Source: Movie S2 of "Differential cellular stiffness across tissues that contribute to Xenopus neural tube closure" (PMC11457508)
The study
The authors use atomic force microscopy (AFM), pressing a bead on a flexible cantilever against the tissue, to measure the stiffness of the neural plate and surrounding tissues in Xenopus laevis embryos and explants, and test whether tissue stiffness matters for neural tube formation.

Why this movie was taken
It records repeated indentations of the non-neural ectoderm of one intact embryo; a companion movie does the same on the neural plate. The embryo, with its vitelline membrane removed, is held in low-melting-point agarose and viewed through a zoom microscope above. No drug treatment or fluorescent marker is mentioned; the view appears to be ordinary light imaging. Single panel, dorsolateral view, anterior to the left. The thin dark bar entering from the right is presumably the cantilever (32.5 µm wide, carrying a 20 µm bead). Elapsed minutes are printed top right, from 12 to 161 over 21 frames; 0 and 150 min correspond approximately to stages 13 and 16. No scale bar is visible in the frames seen.

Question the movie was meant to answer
What does the embryo look like while its non-neural ectoderm is repeatedly indented, and does the shape or position of its visible regions change over this period?

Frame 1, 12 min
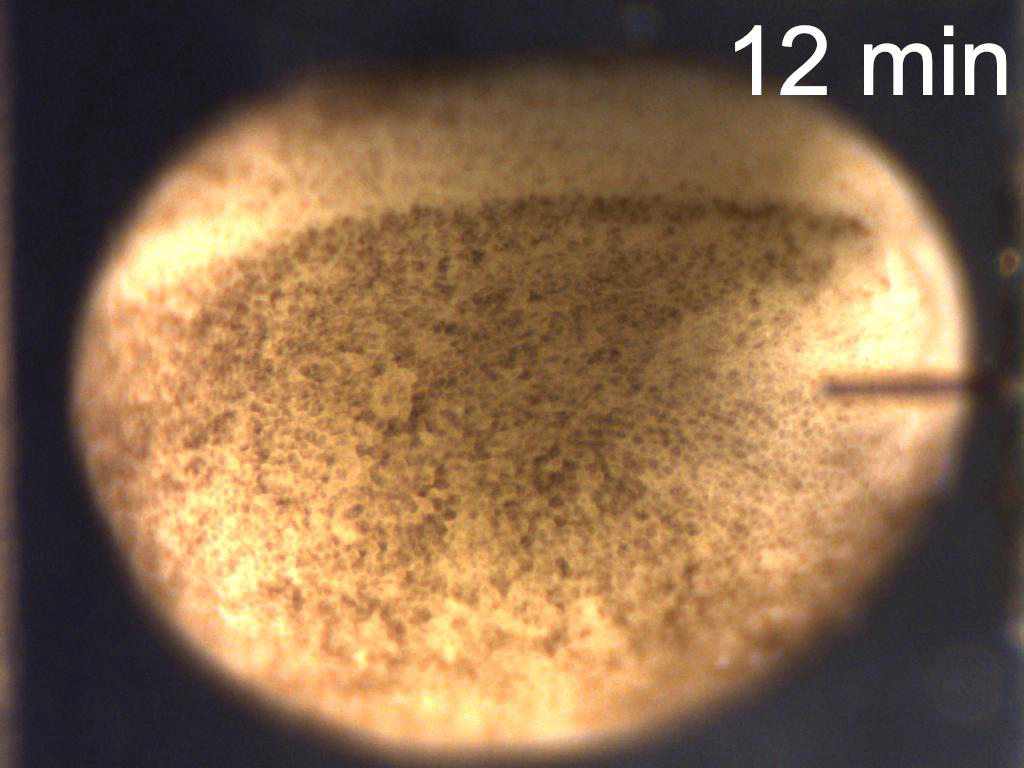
This is an early Xenopus neurula, near stage 13, when the dorsal ectoderm has become neural plate and the rest is non-neural ectoderm, the future epidermis. In Xenopus generally, the plate first narrows and lengthens by cell intercalation, mainly posteriorly, and its cells then constrict apically while its edges rise into folds. The non-neural ectoderm is drawn dorsally with it; one study found this movement passive, with surface cells beside the plate stretched as the plate closes (PMC9340557). How easily each sheet deforms, set by its actomyosin cortex, its adhesions and the tissues beneath, should influence how these forces reshape the embryo. AFM probes this by pressing a bead into the surface and relating force to indentation depth.

The embryo is still a smooth ovoid, with no raised folds or closing groove visible. A row of dark cells runs anteroposteriorly along the upper flank, separating a paler dorsal band from heavily speckled ectoderm. It is probably the dorsal midline, because the companion dorsal view shows a similar dark row there; the two halves of the plate would then lie on either side, unequally pigmented with maternal melanin. It could instead be the near plate edge. No ventral limit of the plate can be made out yet, but the lower flank should be non-neural ectoderm. The cantilever tip overlies the posterior flank, well ventral to the dark row, consistent with a non-neural target. The surface there looks intact, but this view cannot show whether the bead is in contact, and one frame gives no stiffness.

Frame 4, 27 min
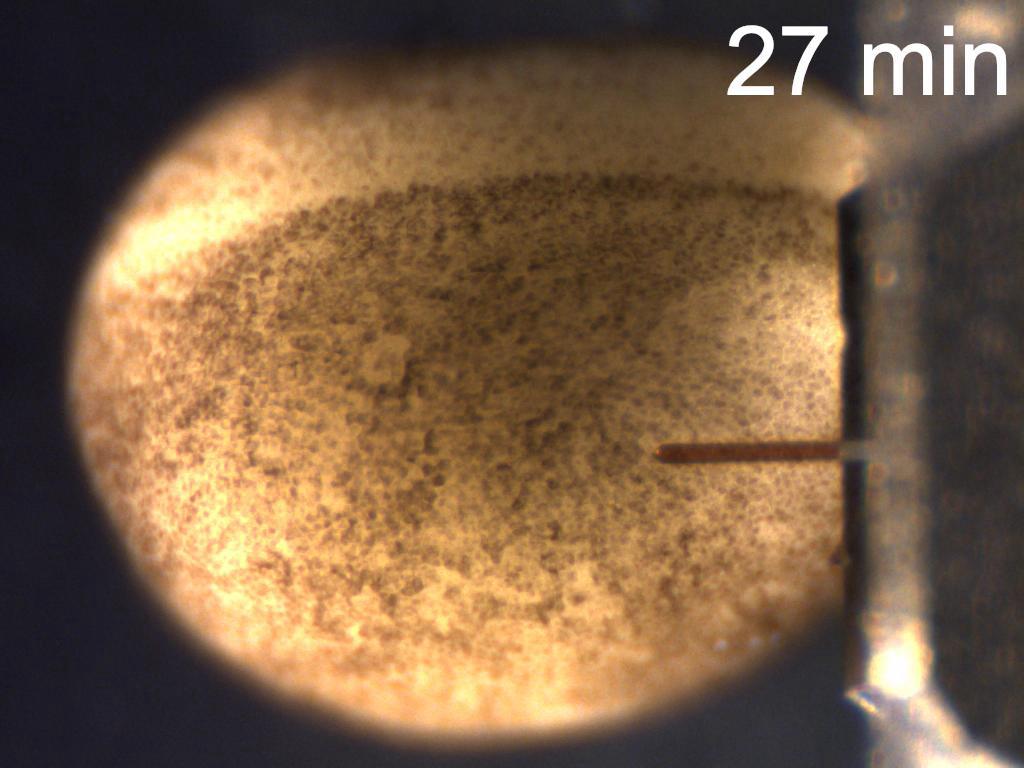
The dorsal ectoderm has begun to converge and lengthen, but only slightly. Much of the apparent dorsal shift of the pale cell cluster, the ventral mottling and the dark dorsal row is movement of the whole embryo, because its ventral outline and bright posteroventral glints shifted the same way. Allowing for that, the flank sheet advanced only about 20 µm dorsally and the dark row hardly at all, with the cells keeping their arrangement. The tissue on either side of the dark row drew closer together by a few percent and stretched about 4% anteroposteriorly. Narrowing with lengthening is what a converging plate does, whereas a rigid roll of the embryo would do neither, although a roll may add to the flank's rise. No folds have risen.

The tip now lies in focus over a more anterior and ventral part of the flank than at 12 min, where its blur suggests it was raised; that earlier position was therefore probably not the measurement site. Surrounding cells show no tear or lasting dent, suggesting that earlier probing did not grossly damage the epithelium.

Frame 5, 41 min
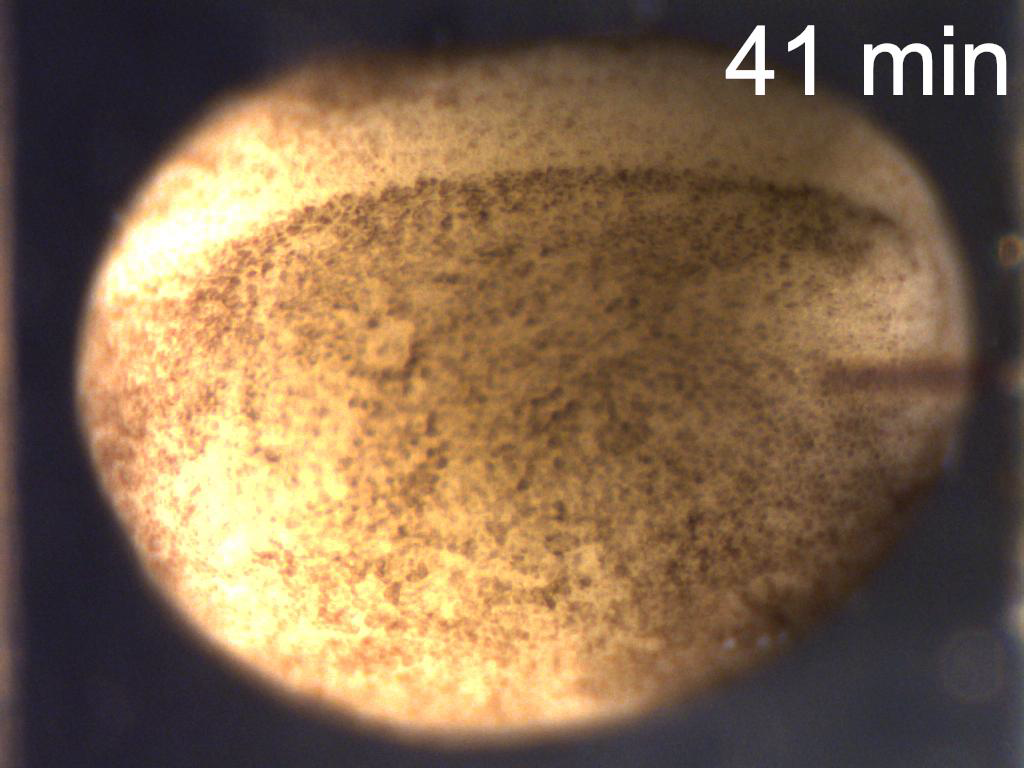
The flank ectoderm is moving dorsally as a coherent sheet, now by about 35 µm, while the dark dorsal row advances less. The pale mid-flank cluster and the darker cell groups farther posterior and ventral moved by similar amounts, keeping their relative arrangement. The embryo's outline barely moved dorsally, so drift does not explain this. The bright posteroventral spots also stayed put, but pigmented cells are moving relative to them, so they are probably surface glints rather than marked cells. The dorsal tissue on both sides of the dark row is narrowing, to about 360 µm from about 380 µm at 27 min if the cross-section is round, and has stretched a further 4% anteroposteriorly. That fits a neural plate in convergent extension pulling the epidermis behind it. A slow roll could add to the flank's rise but would not stretch it.

The row looks sharper, with its dark cells in a narrower line. Crowding or apical constriction could do this, though focus and lighting also changed. No raised fold is evident.

With the probe withdrawn posteriorly and blurred, probably lifted, the row can be followed curving ventrally around the posterior end. The previously probed epithelium shows no persistent pit or tear; the darker round patch nearby was already present at 27 min.

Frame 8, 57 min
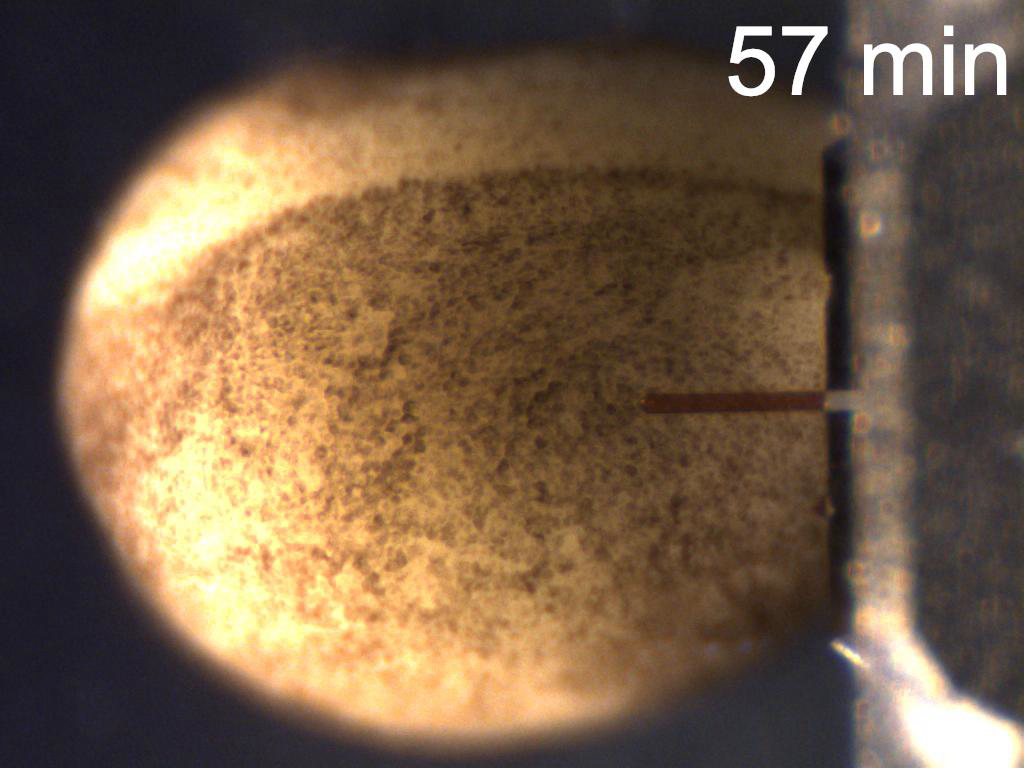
The flank ectoderm advances dorsally at a steady pace, about 35 µm since 41 min or roughly 2 µm/min, with its cells in place. Both ends of the embryo shifted anteriorly together, which is movement of the whole embryo and not elongation. After allowing for that, the pale mid-flank cluster has risen much more than the dark dorsal row, and the tissue between them has narrowed. The pale tissue on the other side of the row is narrowing too, so convergence is centred near the row, as expected if it is the plate midline. The same tissue lengthened anteroposteriorly by another 4%, so foreshortening by a slow roll cannot account for the whole change. I see no neural fold.

The cantilever tip is lowered again, just posterior to the darker round patch. It has been repositioned with the tissue, so roughly the same region is being probed as in the round at 42 min, and the epithelium around the tip shows no tear or pit. The row again looks less crisp with the probe down, so the sharpening I noted at 41 min was probably a focus effect and is weak evidence for apical constriction.

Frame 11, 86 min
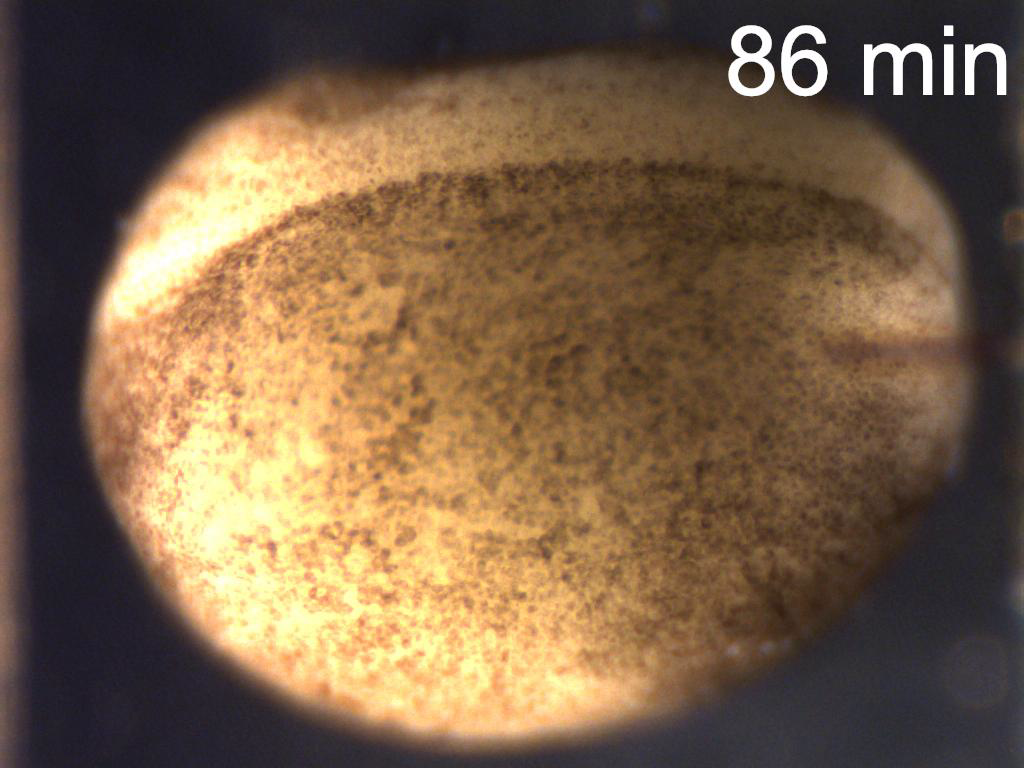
The dorsal ectoderm keeps converging and lengthening, and the flank epidermis follows it as an intact sheet. Over these 29 minutes the pale mid-flank cluster and the darker round patch rose steadily, by about 65 µm, at much the same rate before and after 72 min. The dark row rose far less. Tissue on both sides of the row drew together, so this dorsal zone is now about 290 µm wide against about 330 µm at 57 min, assuming a round cross-section, while it stretched about 8% more anteroposteriorly. Narrowing on both sides fits the two halves of a neural plate converging on their midline. A slow roll may contribute to the flank's rise but cannot produce the lengthening.

Dark cells form a denser, beaded line along the row, and a second, fainter dark edge now runs ventral to it toward the posterior end, perhaps the left margin of the plate. Pigment packed into narrowing apices could darken these cells, but this plane favours the dorsal level and blurs the mid-flank, so constriction is unproven. No raised trunk fold is clear. The embryo itself has not lengthened, so the surface tissue extends over a body of nearly constant length.

The cantilever is lifted again after another round at about 72 min. That epithelium shows no lasting pit or tear, consistent with recoverable deformation, although the softer focus could hide a shallow dent.

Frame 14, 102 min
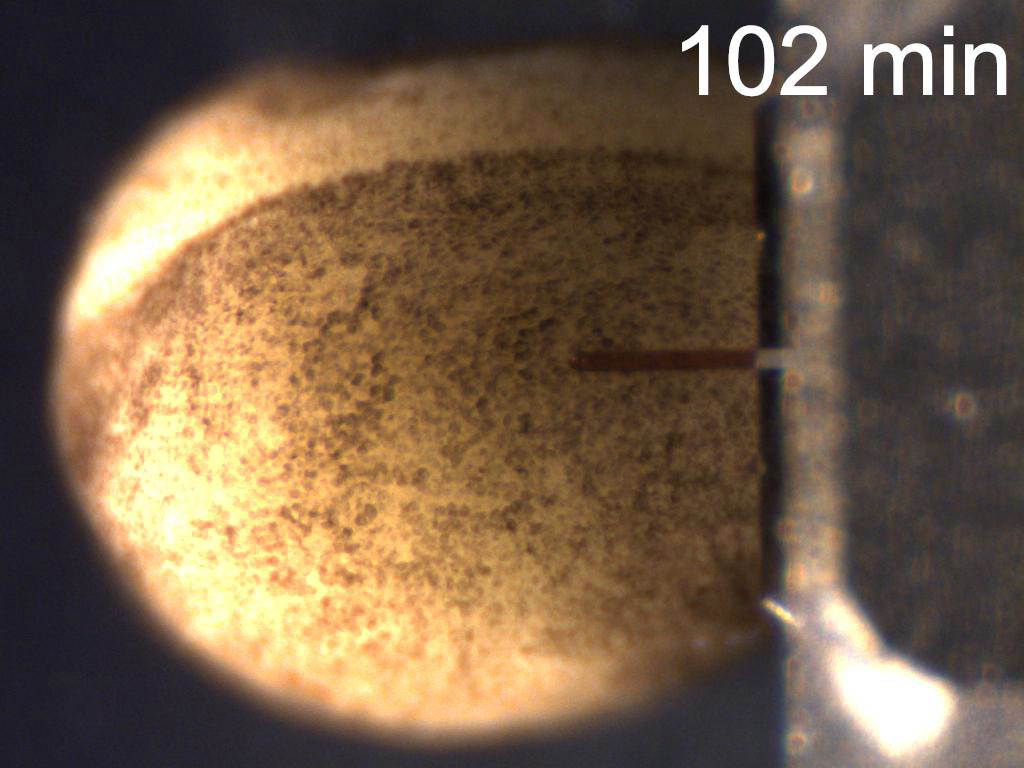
The two sides of the dorsal ectoderm are still closing on the dark row while the flank sheet follows, although the embryo's overall form barely changes. The pale mid-flank cluster and darker round patch rose about 30 µm and the row about 10 µm. The converging zone has narrowed to about 265 µm, assuming a round cross-section, and has lengthened about 3-4% more. The mid-flank epidermis is also stretching anteroposteriorly by a similar amount without narrowing much, so its surface is expanding. That fits a passive sheet being pulled by the plate, as reported for Xenopus surface ectoderm (PMC9340557), better than a sheet crowding against it.

The dark row looks much the same when frames with the probe lifted are compared, so its pigment gives no support for progressive apical constriction here. No raised fold is clear.

The whole embryo shifted anteriorly between the probe-lifted frames, and so did its surroundings, at least in part; stage or camera movement probably explains much of it. Between the rounds at 87 and 102 min, the patch moved dorsally relative to the tip, so the probe now samples slightly more ventral cells. The epithelium still shows no tear or persistent pit.

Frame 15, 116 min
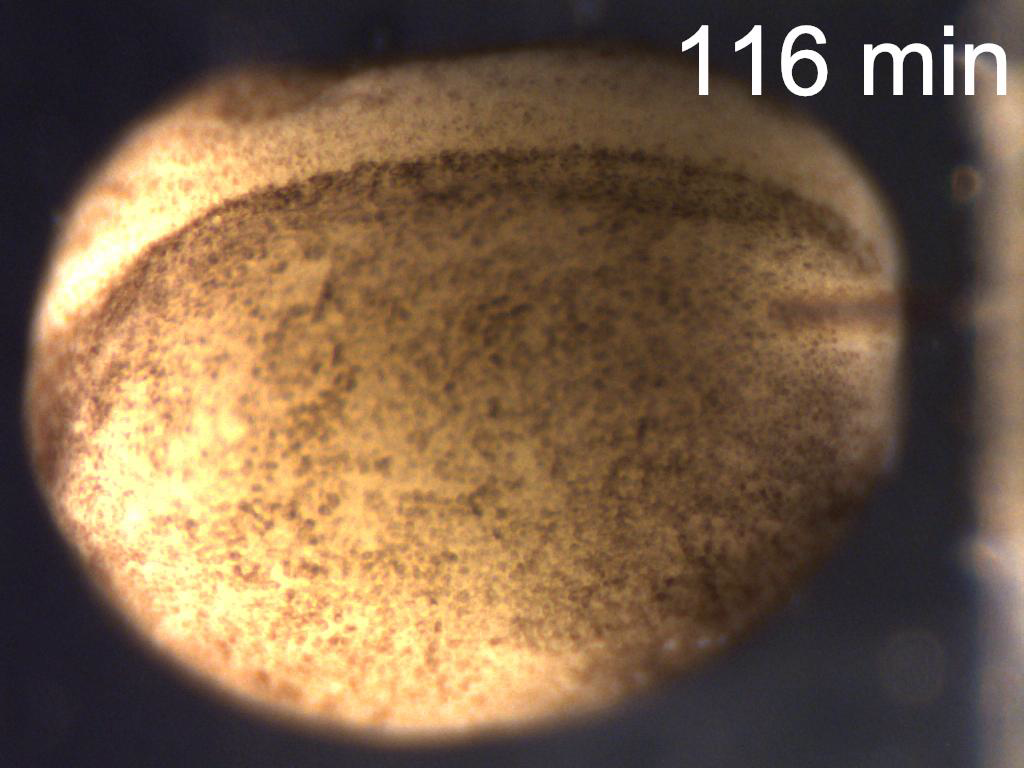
The dorsal zone continues to narrow from both sides, and the left half now stands out as a compact, heavily pigmented strip. After allowing for another anterior shift of the whole embryo, the darker round patch and its neighbours rose about 27 µm, while the dark row stayed almost fixed. The pale tissue on the row's far side narrowed too, and the whole converging zone is now about 235 µm wide, assuming a round cross-section.

With the probe lifted, the strip has a fairly distinct ventral edge, runs beside the row and curves down around the posterior end. It is probably the narrowing left half of the neural plate, with its ventral edge near the forming left fold; if the row were instead the plate edge, the strip would be epidermis on a fold slope. Its cells could be converging, constricting apically or tilting, and these frames cannot separate those causes. Focus favours this level, but the shrinking distances between tracked cells show that the compaction is real. The strip's ventral edge was already faintly visible at 102 min, so it did not arise suddenly.

The flank ventral to the strip is widening anteroposteriorly rather than compacting. The recently probed epithelium kept its cell pattern without a visible tear or pit, consistent with recovery from indentation, though its focus is soft.

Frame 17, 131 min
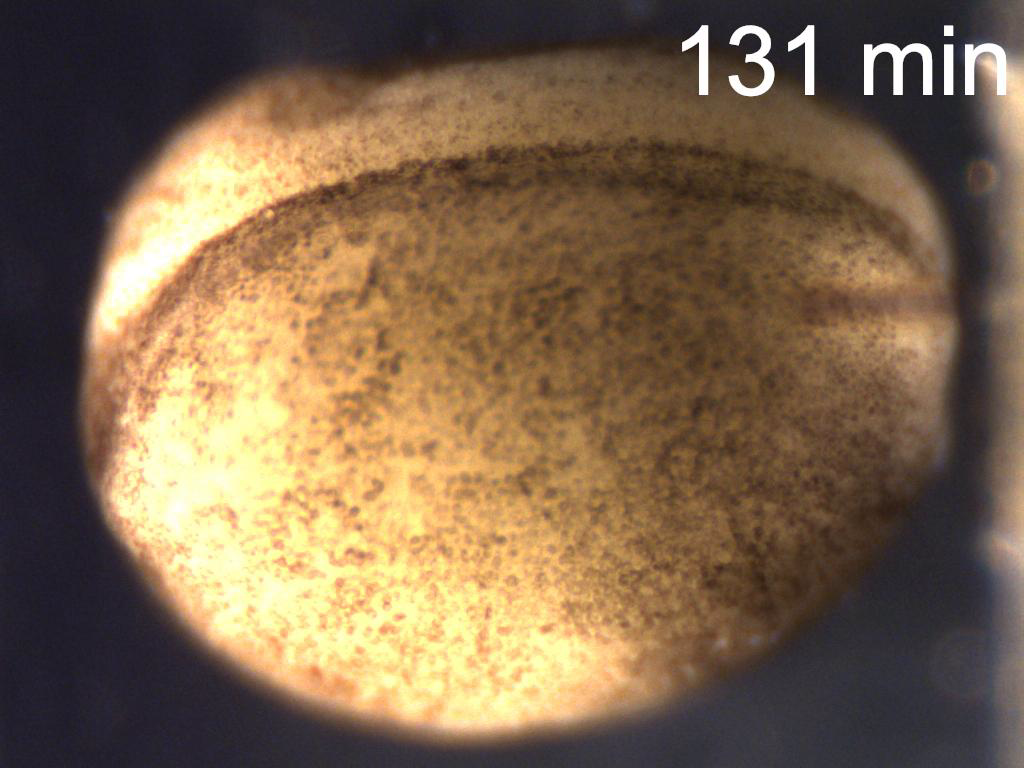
The plate region is still converging on the dark row, and a fold edge is now showing at the anterior end. After allowing for a posterior shift of the whole embryo, the pale mid-flank cluster and the darker round patch rose about 33 µm and the row about 15 µm. The converging zone spanning the row has shrunk to about 205 µm from about 235 µm at 116 min, assuming a round cross-section. With the probe lifted at both times, the pigmented strip ventral to the row looks narrower, with dark lines along both edges. That fits the left half of the plate narrowing as its edge folds, although its cells might also be tilting or constricting.

Anteriorly, the flank side of the strip forms a smoother, sharper lip against brown tissue at the embryo's margin, which suggests early relief of the left anterior fold. The embryo has not lengthened overall, but the dorsal surface keeps stretching anteroposteriorly, so convergent extension is evident in the tissue even though it does not show in the outline.

Another probing round near the round patch, at about 118 min, left neither a tear nor a visible pit, consistent with recoverable deformation, although the mid-flank is again softly focused.

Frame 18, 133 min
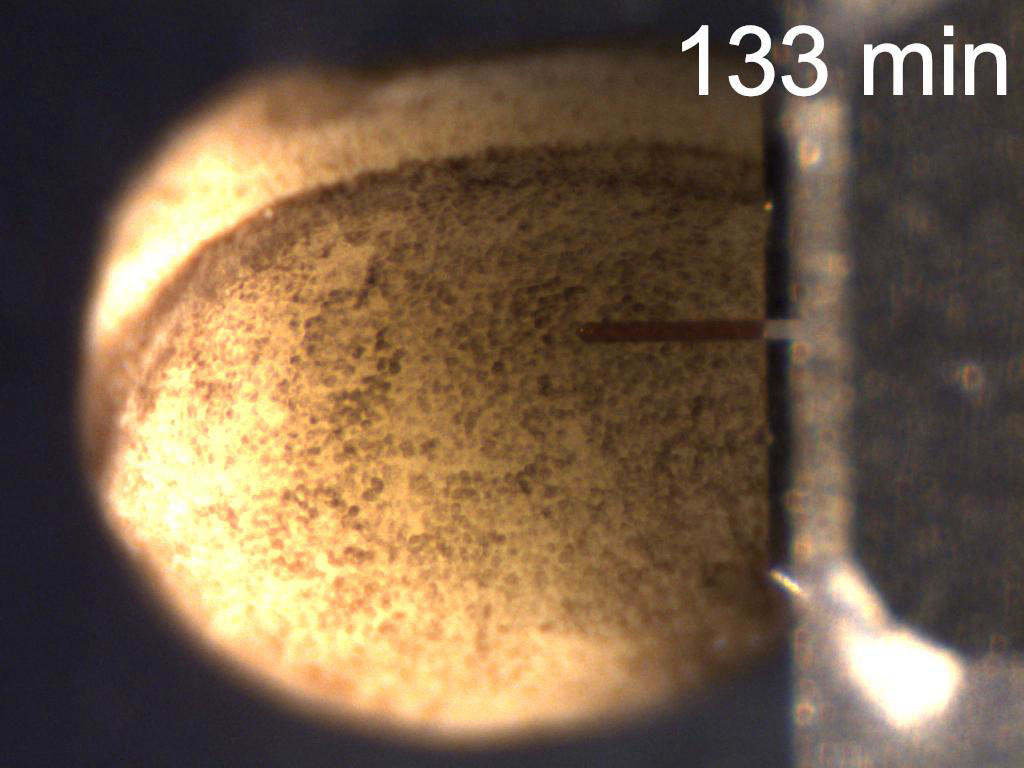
The embryo is essentially unchanged over these two minutes: this is a new measurement round, too short for clear tissue movement. At the preceding pace of about 2 µm/min the flank should advance by only a few micrometres, so the stillness of the pale mid-flank cluster and the dark row does not show that the movement has paused. It does show that lowering the probe neither drags nor rolls the embryo visibly. The hidden posterior end is only covered by the cantilever's chip.

The tip lies just posteroventral to the darker round patch, so the flank is still being sampled there. Judged against the 32.5 µm cantilever, the bead is about as wide as one or a few pigmented cells. The reading should therefore reflect the local cell cortex and junctions plus the layers beneath, depending on indentation depth.

The mid-flank is now sharp, and the exposed epithelium around the tip shows no tear or pit, strengthening the case for recovery after earlier rounds. The pigmented strip beside the dark row remains discernible in this plane, so it is not just a focus effect.

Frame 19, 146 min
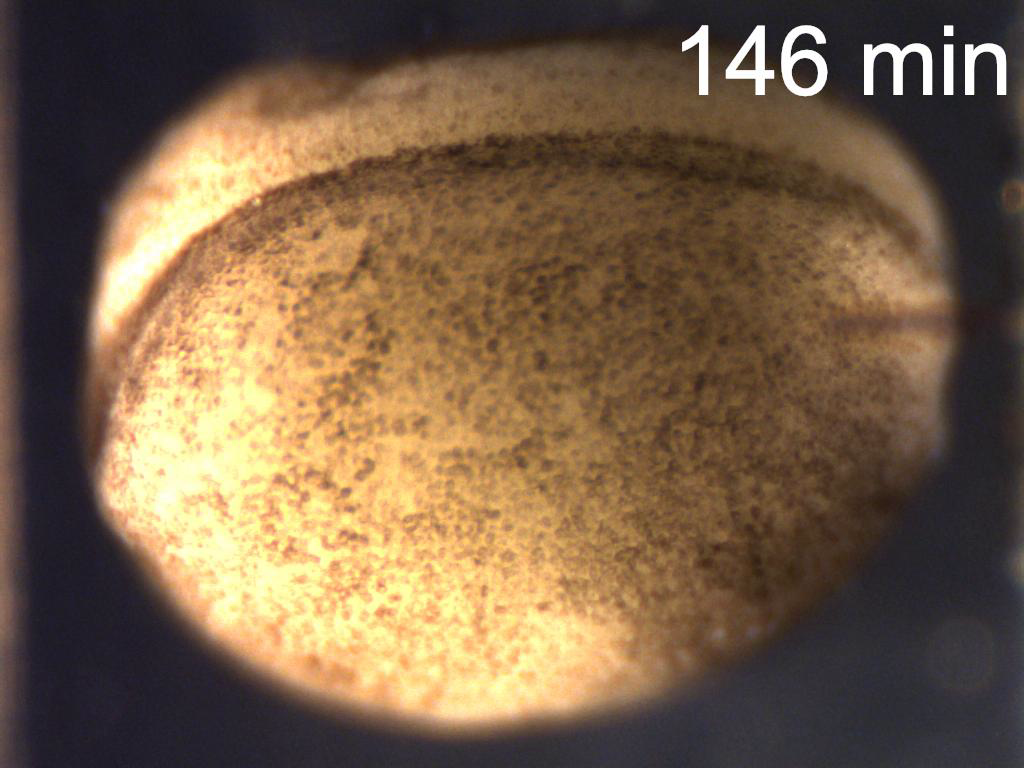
The plate region keeps narrowing, now near stage 16, and the flank ectoderm follows it dorsally as an intact sheet. The whole embryo has shifted slightly in the dorsal direction, as its ventral outline shows. Beyond that shift, the pale mid-flank cluster and darker cell groups farther ventral have risen by about 25 µm, while the dark row has risen little. The converging zone spanning the row is down to about 190 µm, assuming a round cross-section, and is still lengthening anteroposteriorly.

Lifting the probe exposes the heavily pigmented strip as a narrow, nearly continuous band beside the row, curving around the posterior end. It is probably the left half of the closing plate, darkened as its cells converge, constrict or tilt into the fold, although focus again favours this level. At the anterior end the flank forms a distinct lip that partly overhangs brown tissue at the margin, so the left anterior fold appears to have gained relief. No tall fold stands up along the trunk.

The flank cells are more widely spaced anteroposteriorly, fitting epidermis stretched by the closing plate. The epithelium probed at 133 min keeps its cell pattern without an obvious tear or pit, consistent with recovery, although soft focus could hide a shallow dent.

